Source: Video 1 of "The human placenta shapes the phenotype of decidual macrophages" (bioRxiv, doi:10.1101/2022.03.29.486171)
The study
The authors compare immune cells, chiefly macrophages, from two regions of the first-trimester human decidua (6-10 weeks, elective terminations): decidua basalis (decB), where the placenta forms, and donor-matched decidua parietalis (decP), which is unaffected by placentation.

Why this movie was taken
It belongs to functional tests of macrophages isolated from the two regions. By its number it shows decP macrophages (decPAMs); Video 2 is the decB counterpart. No label in the frames confirms this. Macrophages were defined as CD45+CD14+CD163+CD206+ and seeded at 250,000 cells/ml in decidua culture medium at 37°C and 5% CO2. Single panel, greyscale transmitted light, no fluorescent marker, no treatment mentioned. Pictures were taken every 5 min for 24 h; cells were tracked between 12 and 24 h. The file has about 145 distinct frames, which would be about 12 h at that rate, but which part of the recording is not stated and no clock is printed. Scale bar 200 µm.

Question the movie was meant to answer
How do isolated decP macrophages behave in culture over time, do they move, and how does their speed compare with that of decB macrophages?

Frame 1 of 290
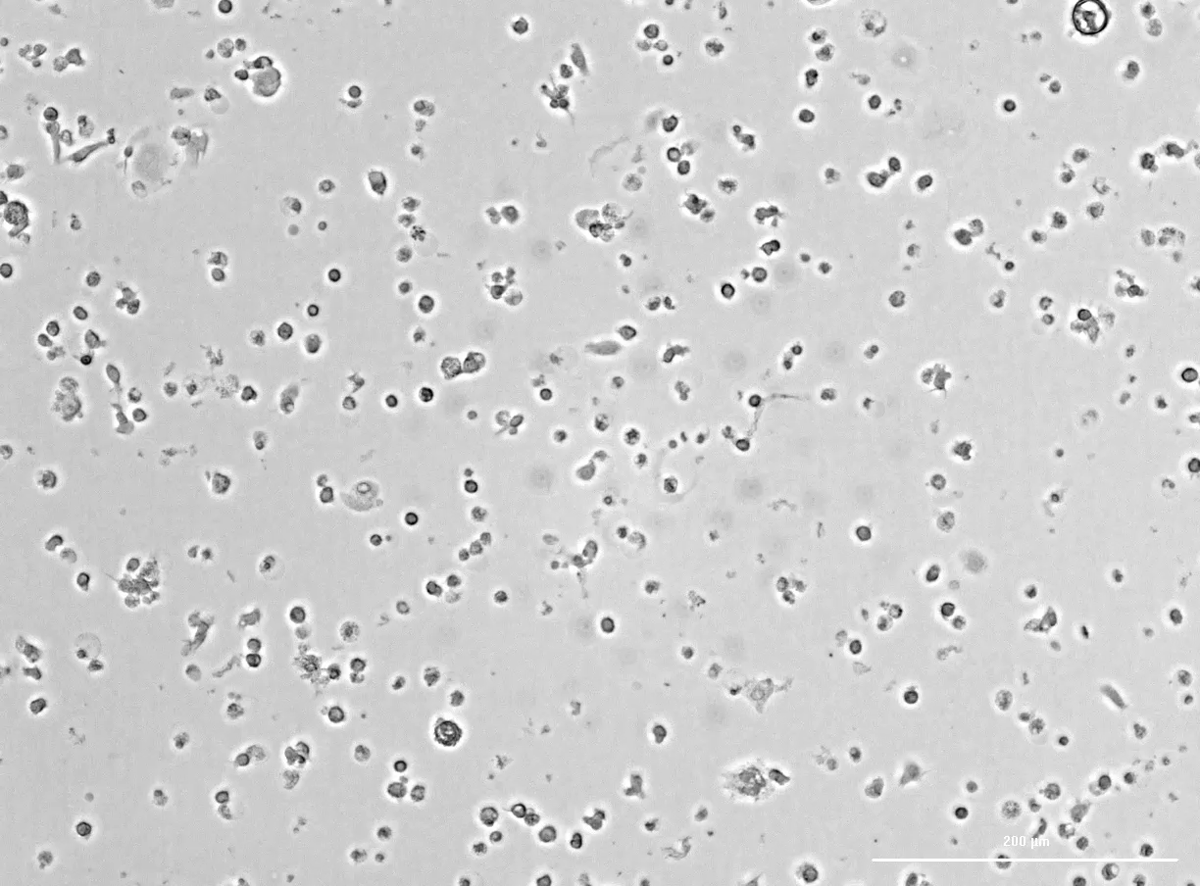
These are probably macrophages from the decidua parietalis, the uterine lining away from the placenta, sorted as CD45+CD14+CD163+CD206+ cells and now without their stroma, vessels and neighbouring leukocytes. In tissue, such macrophages patrol, engulf dead cells and debris, and help keep the mother's immune response tolerant. Macrophages generally crawl by pushing out an actin-rich front, gripping through integrins and pulling in the rear with myosin. CD163 and CD206 are scavenger receptors, so good phagocytes are expected. With no treatment mentioned, the test is of intrinsic behaviour: whether the cells attach, polarise and travel, and how fast compared with decidua basalis macrophages.

At this point most cells are only weakly engaged with the dish. They are round, roughly 8–12 µm across and ringed by phase halos, as loosely attached cells are; some may be dying or non-macrophage carry-over, which shape alone cannot settle. A minority have clearly adhered: some are spindle-shaped with tapered tails, one pair is joined by long thin processes, and a few are flattened to 25–30 µm. Several cells sit in clumps, and pale, swollen ghosts and granular fragments point to death after isolation, leaving material to scavenge. Motility cannot be judged from one frame.

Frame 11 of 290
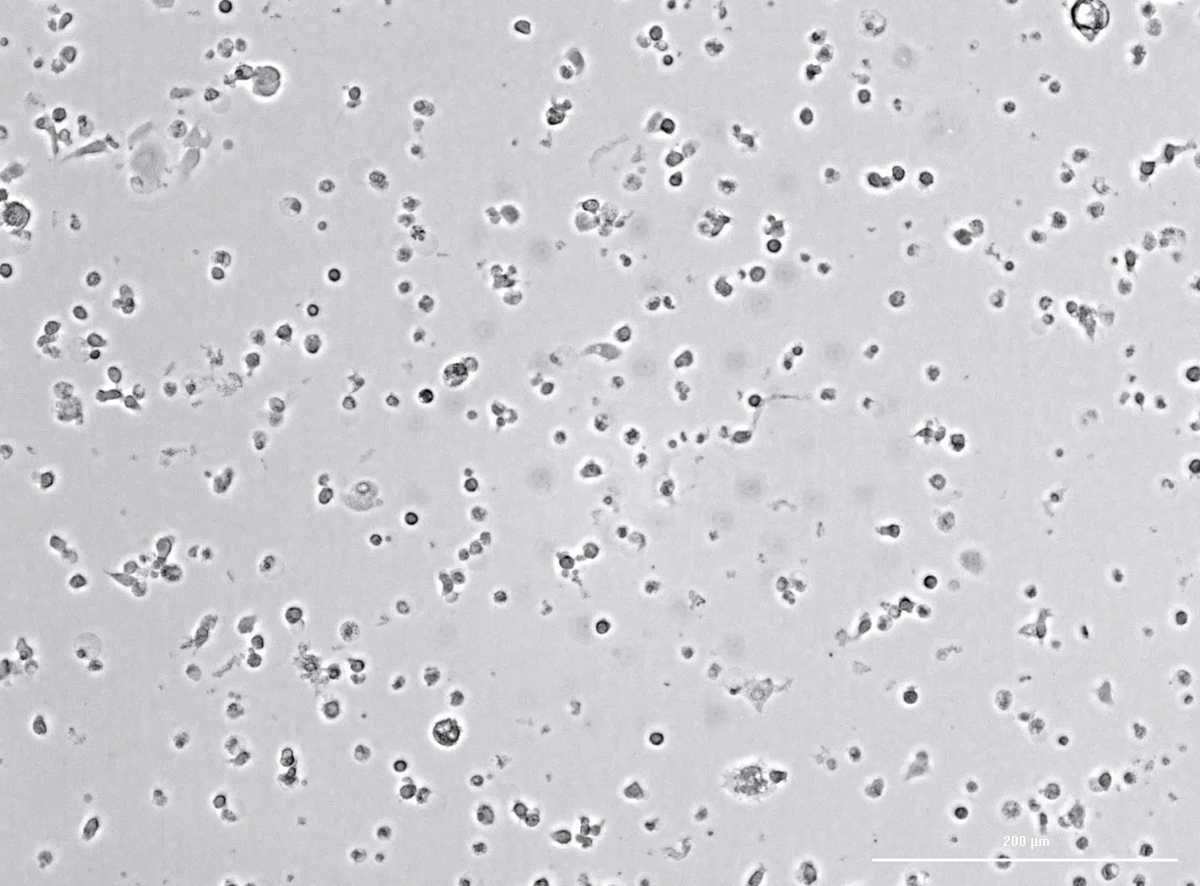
The population is already splitting into fast-moving macrophages and cells that barely engage the dish. Over roughly 25 min (if the stated 5-min interval applies), many round cells hold their positions, which argues against stage drift. Right of centre, a ragged macrophage leaves a round neighbour and shifts some 15–30 µm between successive pictures, about 4 µm/min, yet doubles back so often that it ends only about 40 µm away. Speed is therefore available from the start; what this cell lacks is a front that lasts.

Near the upper centre, another ragged cell throws out thin projections that change shape from picture to picture yet gains little ground. Toward the left edge, one cell draws out into a process tens of micrometres long and then pulls back into a compact body, probably by actin-driven extension followed by myosin contraction. A tight clump below it loosens into separate, partly tapered cells, suggesting that cell contacts give way to grip on the dish.

A flattened central cell stretches toward granular debris, then shortens and shows a bright inclusion. This could be a phagosome or fluid-filled vacuole, but uptake itself is not resolved. The pair linked by long processes stays anchored.

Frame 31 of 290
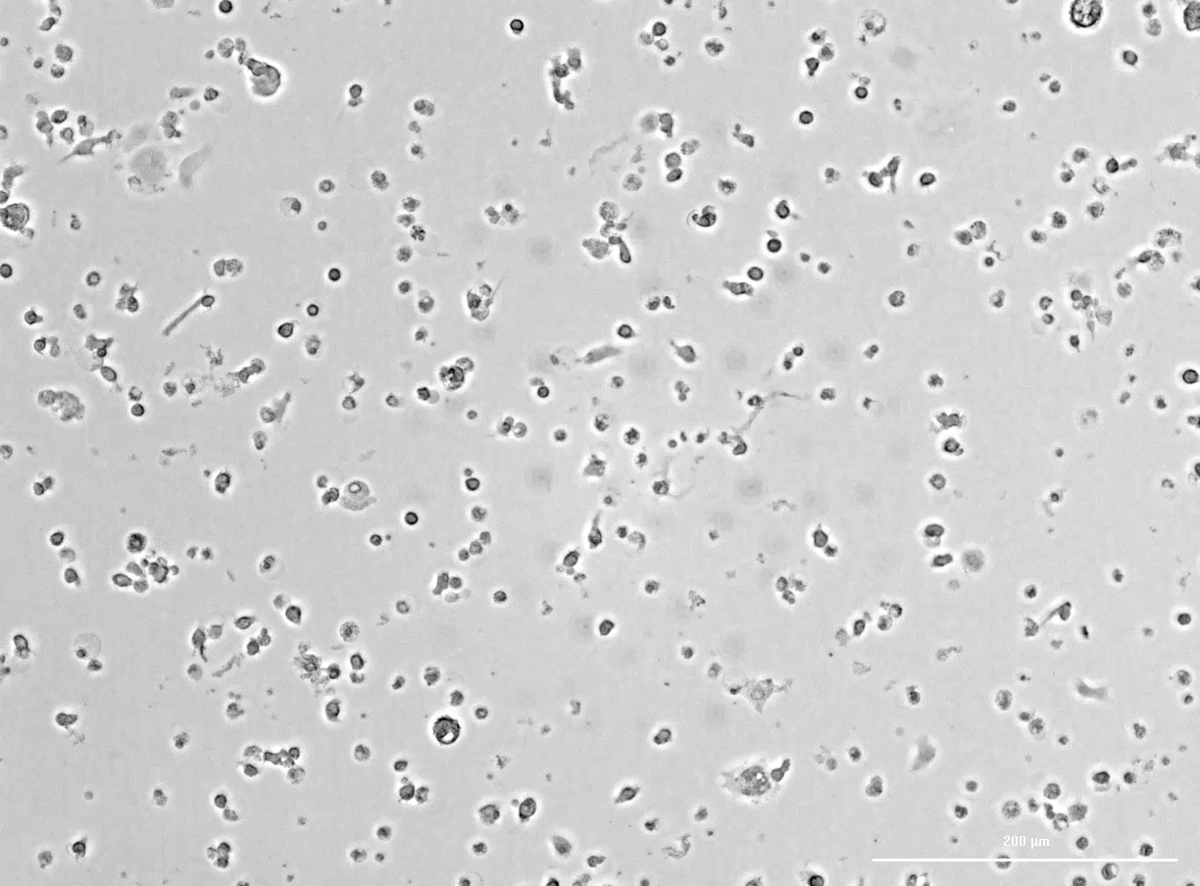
Travelling macrophages can take passive neighbours with them, while most round cells stay put. Over about 50 min (if the 5-min interval holds), a dark cell in the lower right of centre leaves a loose cluster and covers about 70 µm in 40 min, close to 2 µm/min. A small round cell follows the whole way at its rear, sometimes on a short stalk. The follower has no front of its own, so adhesion and towing are the likeliest explanation.

The ragged cell right of centre keeps shuttling between a round cell and a darker pair about 50 µm apart, fast in each run but with almost no net gain. Near the centre, a round cell sprouts a spike, swings its long axis, draws out a tail and then shortens, remaining nearly in place: extension probably fails to establish a lasting front before contraction resets the cell. Below the upper-left flattened group, another cell develops a straight process about 35 µm long late in the interval. This could be a trailing tail held by adhesions or a probing extension.

The linked pair remains anchored even as its lower cell changes shape. The flattened cell's bright inclusion fades within about 10 min, which favours a short-lived vacuole or membrane fold over a retained phagosome.

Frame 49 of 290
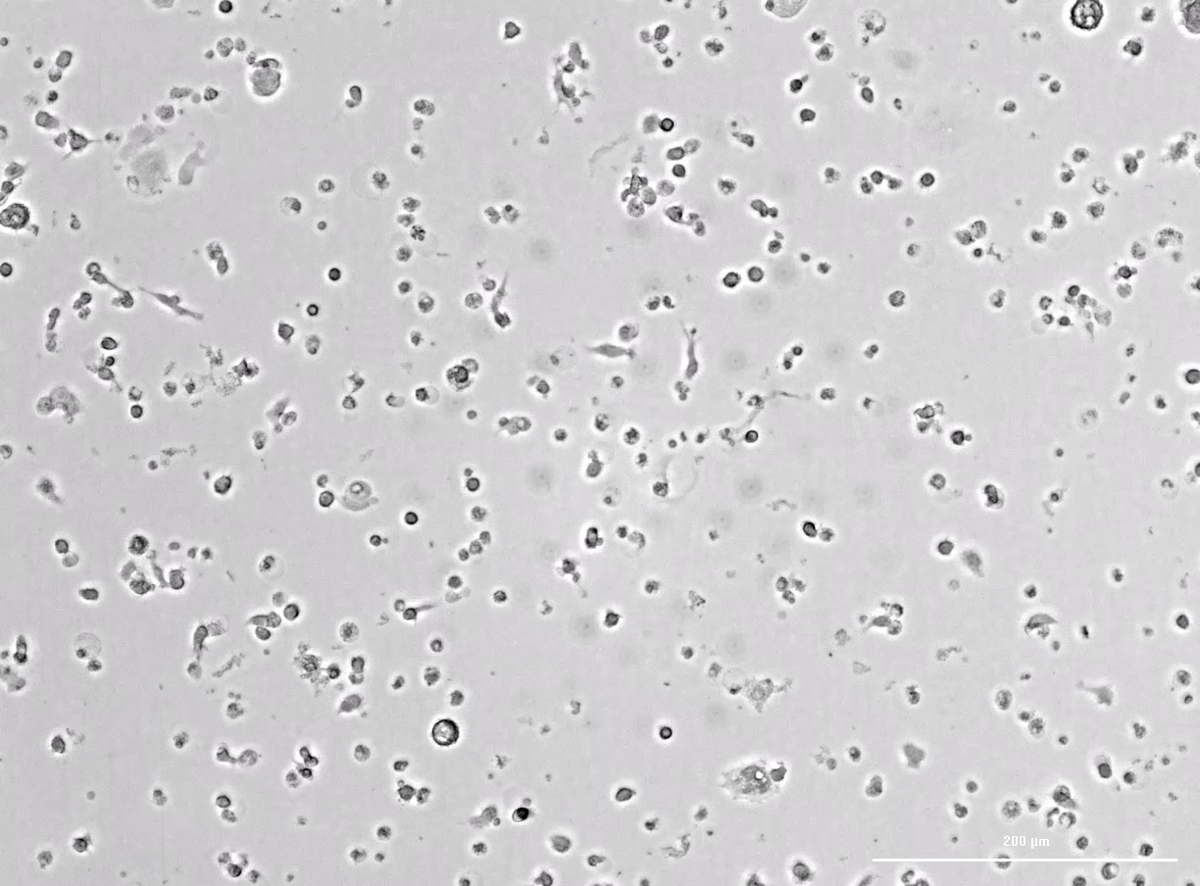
Macrophages again move with cells attached to them. On the right, a dark cell stuck to a paler, granular one carries it past a stationary round neighbour. Together they cover about 45 µm in roughly 45 min if the 5-min interval holds, about 1 µm/min. A second towing pair suggests that adhesion between cells survives the forces of crawling.

Many active cells instead reset their polarity. The central cell turns spiky, compact, spindle-shaped and round again before stretching to about 45 µm. Such repeated cycles probably reflect actin extension alternating with myosin contraction, without a stable front. The straight process on the left withdraws, and probably the same cell then extends about 55 µm in another direction and moves its body along the new process. This favours probing over the fixed trailing tail considered earlier.

Above the centre, a cluster that has been there from the start, until now drawn out, rounds up into a compact rosette and shifts about 30 µm. Its members stay together as they move, so they hold on to one another more than to the dish; whether one of them pulls is not clear yet. The linked pair keeps its processes although its lower cell rounds up.

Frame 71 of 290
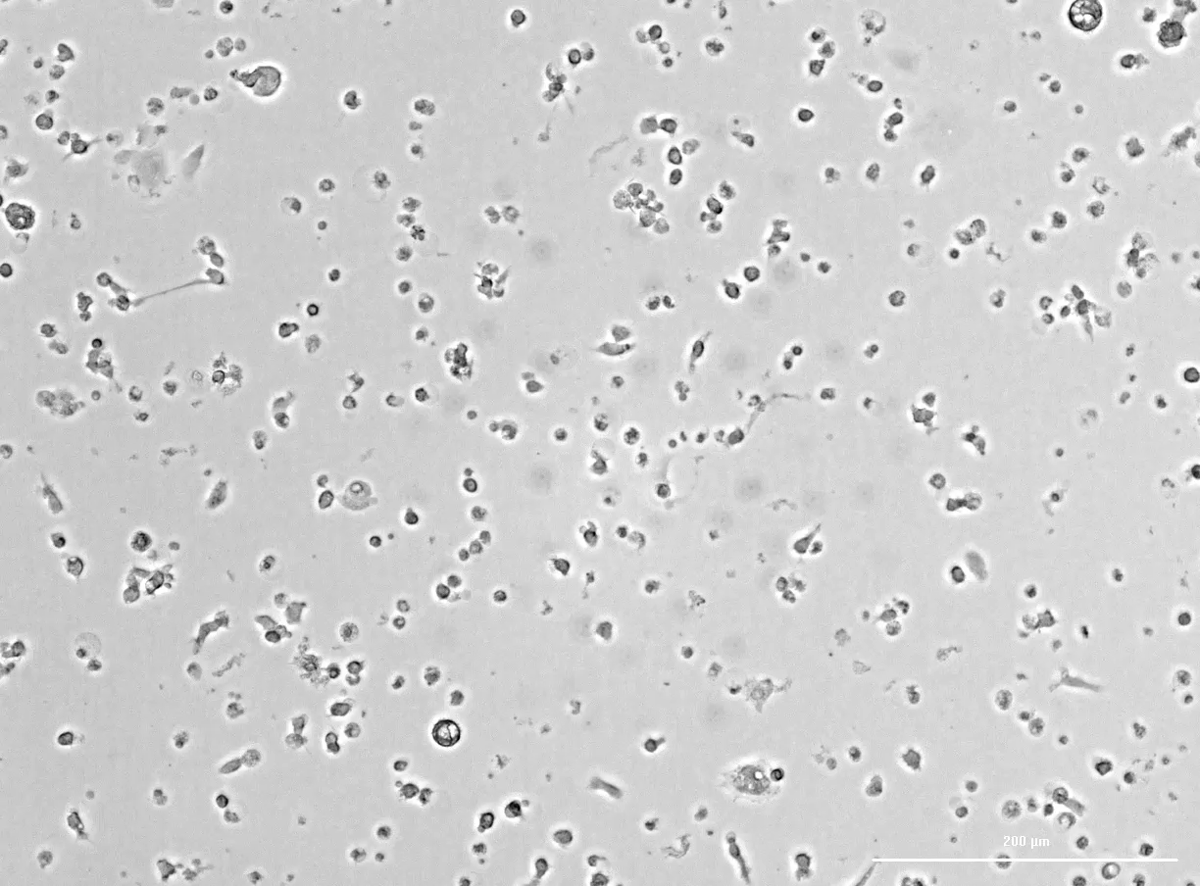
On the left, a macrophage shuttles to and fro along its own stretched process. Over roughly 55 min at the stated interval, its body runs to one end, leaves a thin, straight strand behind, returns to the group at the other end, then runs out again, ending with a strand about 60 µm long. Each crossing covers about 40–50 µm in 10–15 min, 3–4 µm/min. Both tips stay gripped while the body changes ends, so front and rear swap without either adhesion being given up. The strand's straightness suggests tension.

Just below, a dark macrophage that had sat beside a granular debris patch moves into it and drags fragments together. A round cell inside a ghost-like outline is pulled toward it by about 15 µm. This is the behaviour expected of a scavenger, but no particle is seen to disappear inside the cell.

Left of centre, a tapered cell lets go of one neighbour, travels about 25 µm and settles against a round pair. The central cell again shortens, rounds and re-elongates almost in place, supporting unstable polarity.

One correction: the "linked pair" may not be two living cells, because its branched process barely changes while the lower cell shifts about 10 µm beside it; the process may be residue or a fibre.

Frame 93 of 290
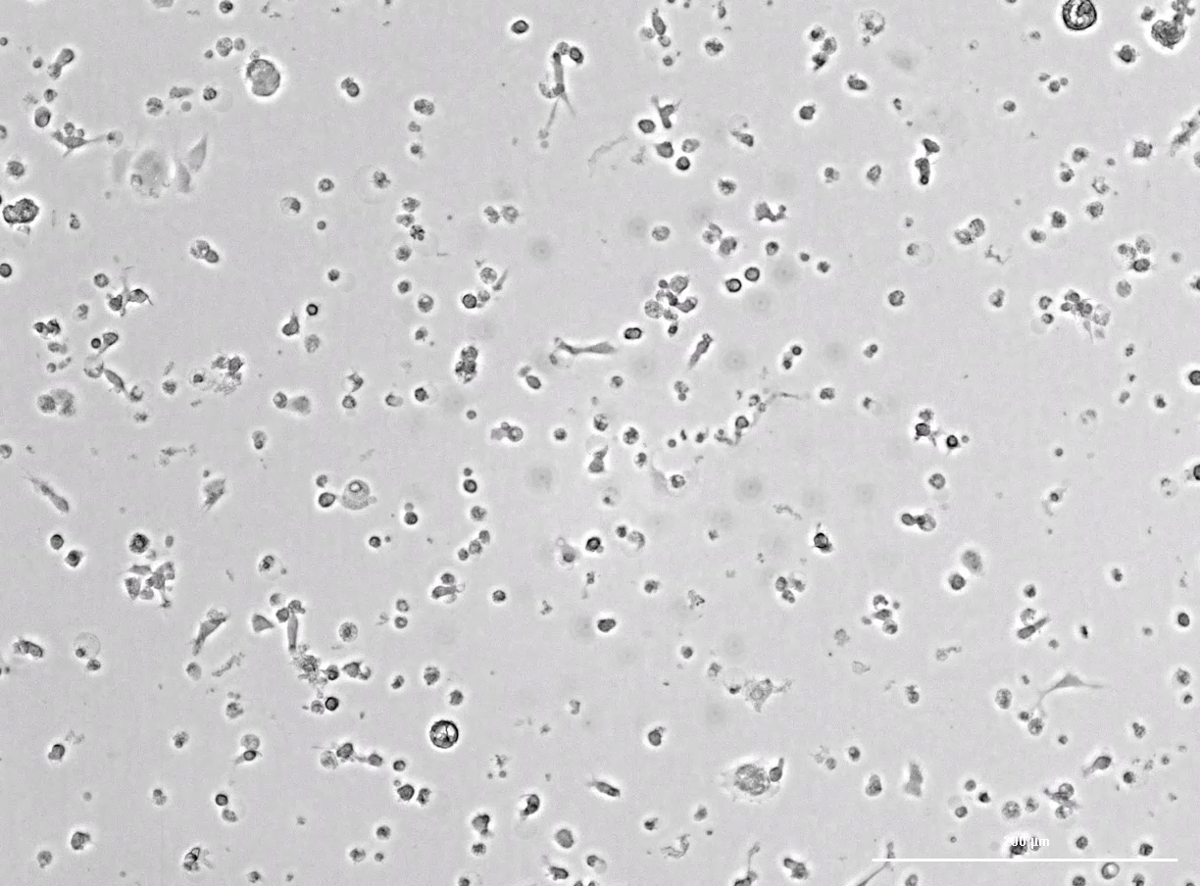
The rosette above the centre now makes a long journey as a unit, about 60 µm toward the central spindle cell in roughly 55 min at the stated interval. A dark, active macrophage takes up its leading side, at one point joined to the rest by a short strand, so it probably tows adherent, passive neighbours, though force is not visible. One large round member drops off and stays where it was left, while a round pair that had never moved is reached and absorbed. Neither drift nor flow would sort cells in this way; adhesion would.

On the left, the shuttling cell stays at the far end of its strand for about half the interval. Then the strand disappears and the body reappears beside the left group, nearly 40 µm away within 5 min. Release of the far tip and recoil under tension would fit, though the moment itself falls between pictures. Below, a dark macrophage keeps working within the granular debris, shifting fragments without clearing them.

The central spindle cell stretches to about 40 µm and stays long, while its neighbour repeatedly shortens and re-extends nearly in place. Polarity is therefore lasting in some cells and brief in others.

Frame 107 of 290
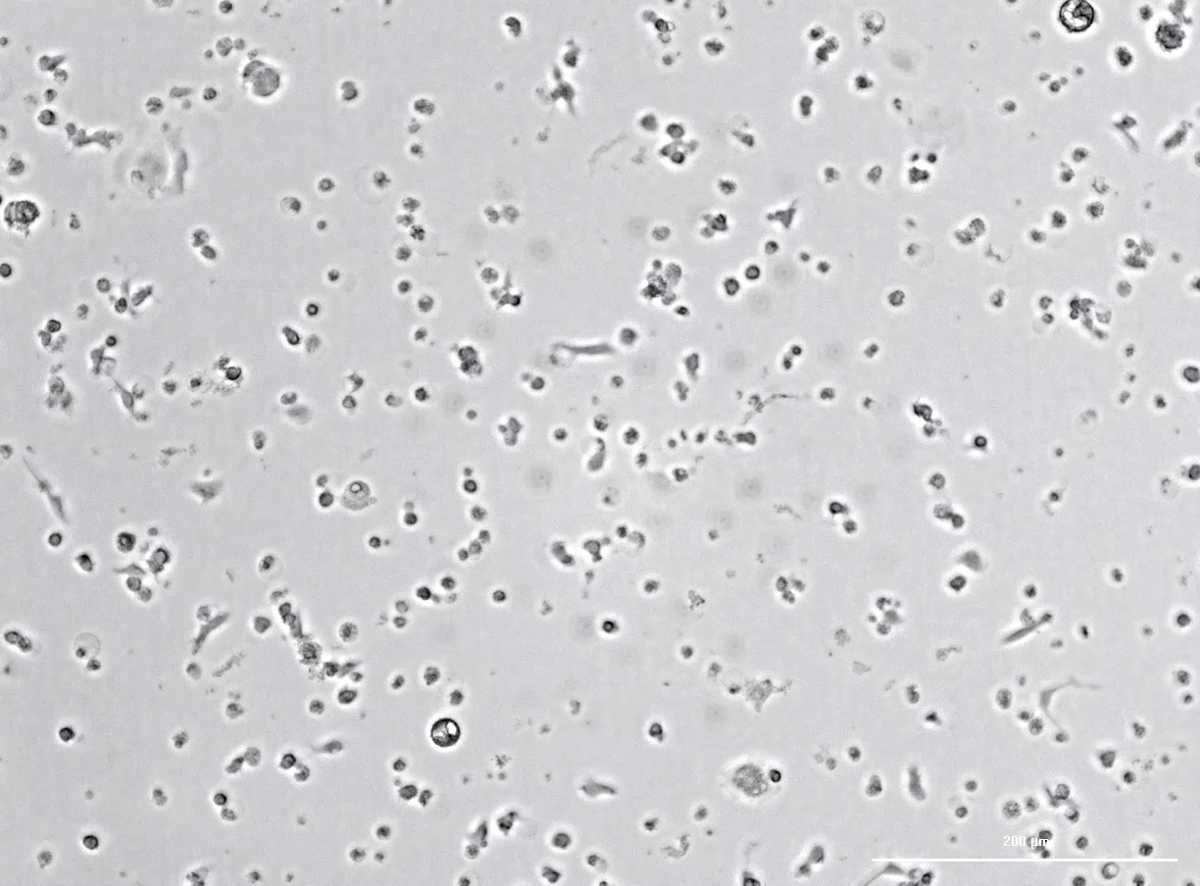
The travelling rosette has stalled, so group movement in these macrophages is as intermittent as single-cell travel. Over roughly 35 min at the stated interval it shifts only about 10 µm, while cells inside it keep rearranging. Continued activity without travel would fit members pulling in different directions, though forces cannot be seen.

Just above and to its right, two spiky cells meet, separate and extend again. One stretches toward a round pair, then compacts against it, and neither gains much ground. Such brief contacts look exploratory; no uptake is resolved. Near the top, another macrophage draws in most of a long process and becomes compact.

Polarity still lasts in some cells: the central spindle stays about 40 µm long, and one at the left edge lengthens to about 50 µm.

The branched process of the former "linked pair" persists after its lower cell stretches along it and then moves away, strengthening the view that it is residue or a fibre.

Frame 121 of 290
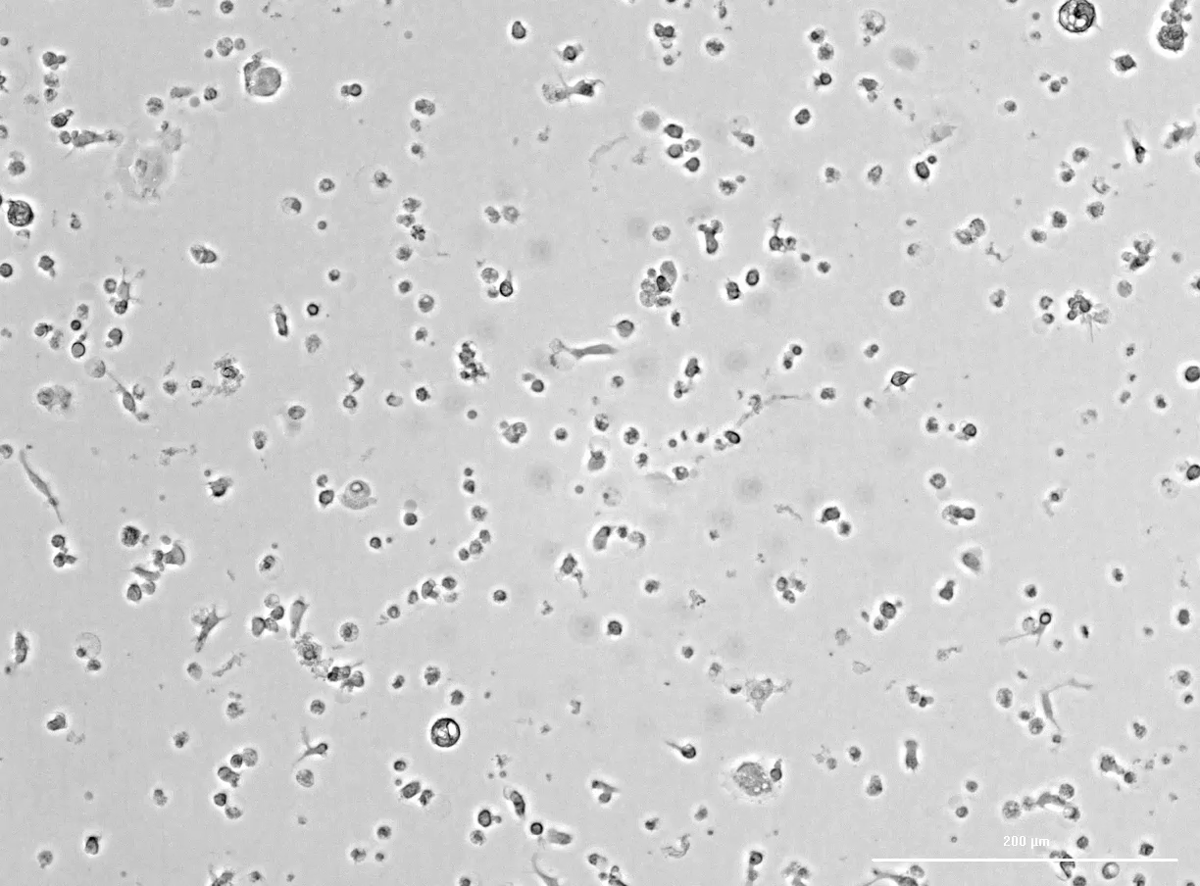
Macrophage travel right of centre again comes as a short burst, with the rosette still stalled. Among crowding cells where the fast shuttling macrophage has been working, one cell appears to leave and cover roughly 35–50 µm within 5–10 min at the stated interval, before stopping as a small, isolated spiky cell. It is probably the same shuttler, though matching cells within the crowd is uncertain. Averages near 1 µm/min therefore mix fast runs with pauses. Probably a short-lived dominant front forms after contact and then collapses.

The rosette holds its place while a darker member shifts around it, so activity within the group does not guarantee that it is dragged along. Above it, the ragged macrophage moves away from the round pair, then returns and contacts it with a process extended behind; no uptake is resolved.

Polarity remains long-lived in the central spindle and the left-edge cell, whereas a lower-right spindle contracts into a compact body with thin processes.

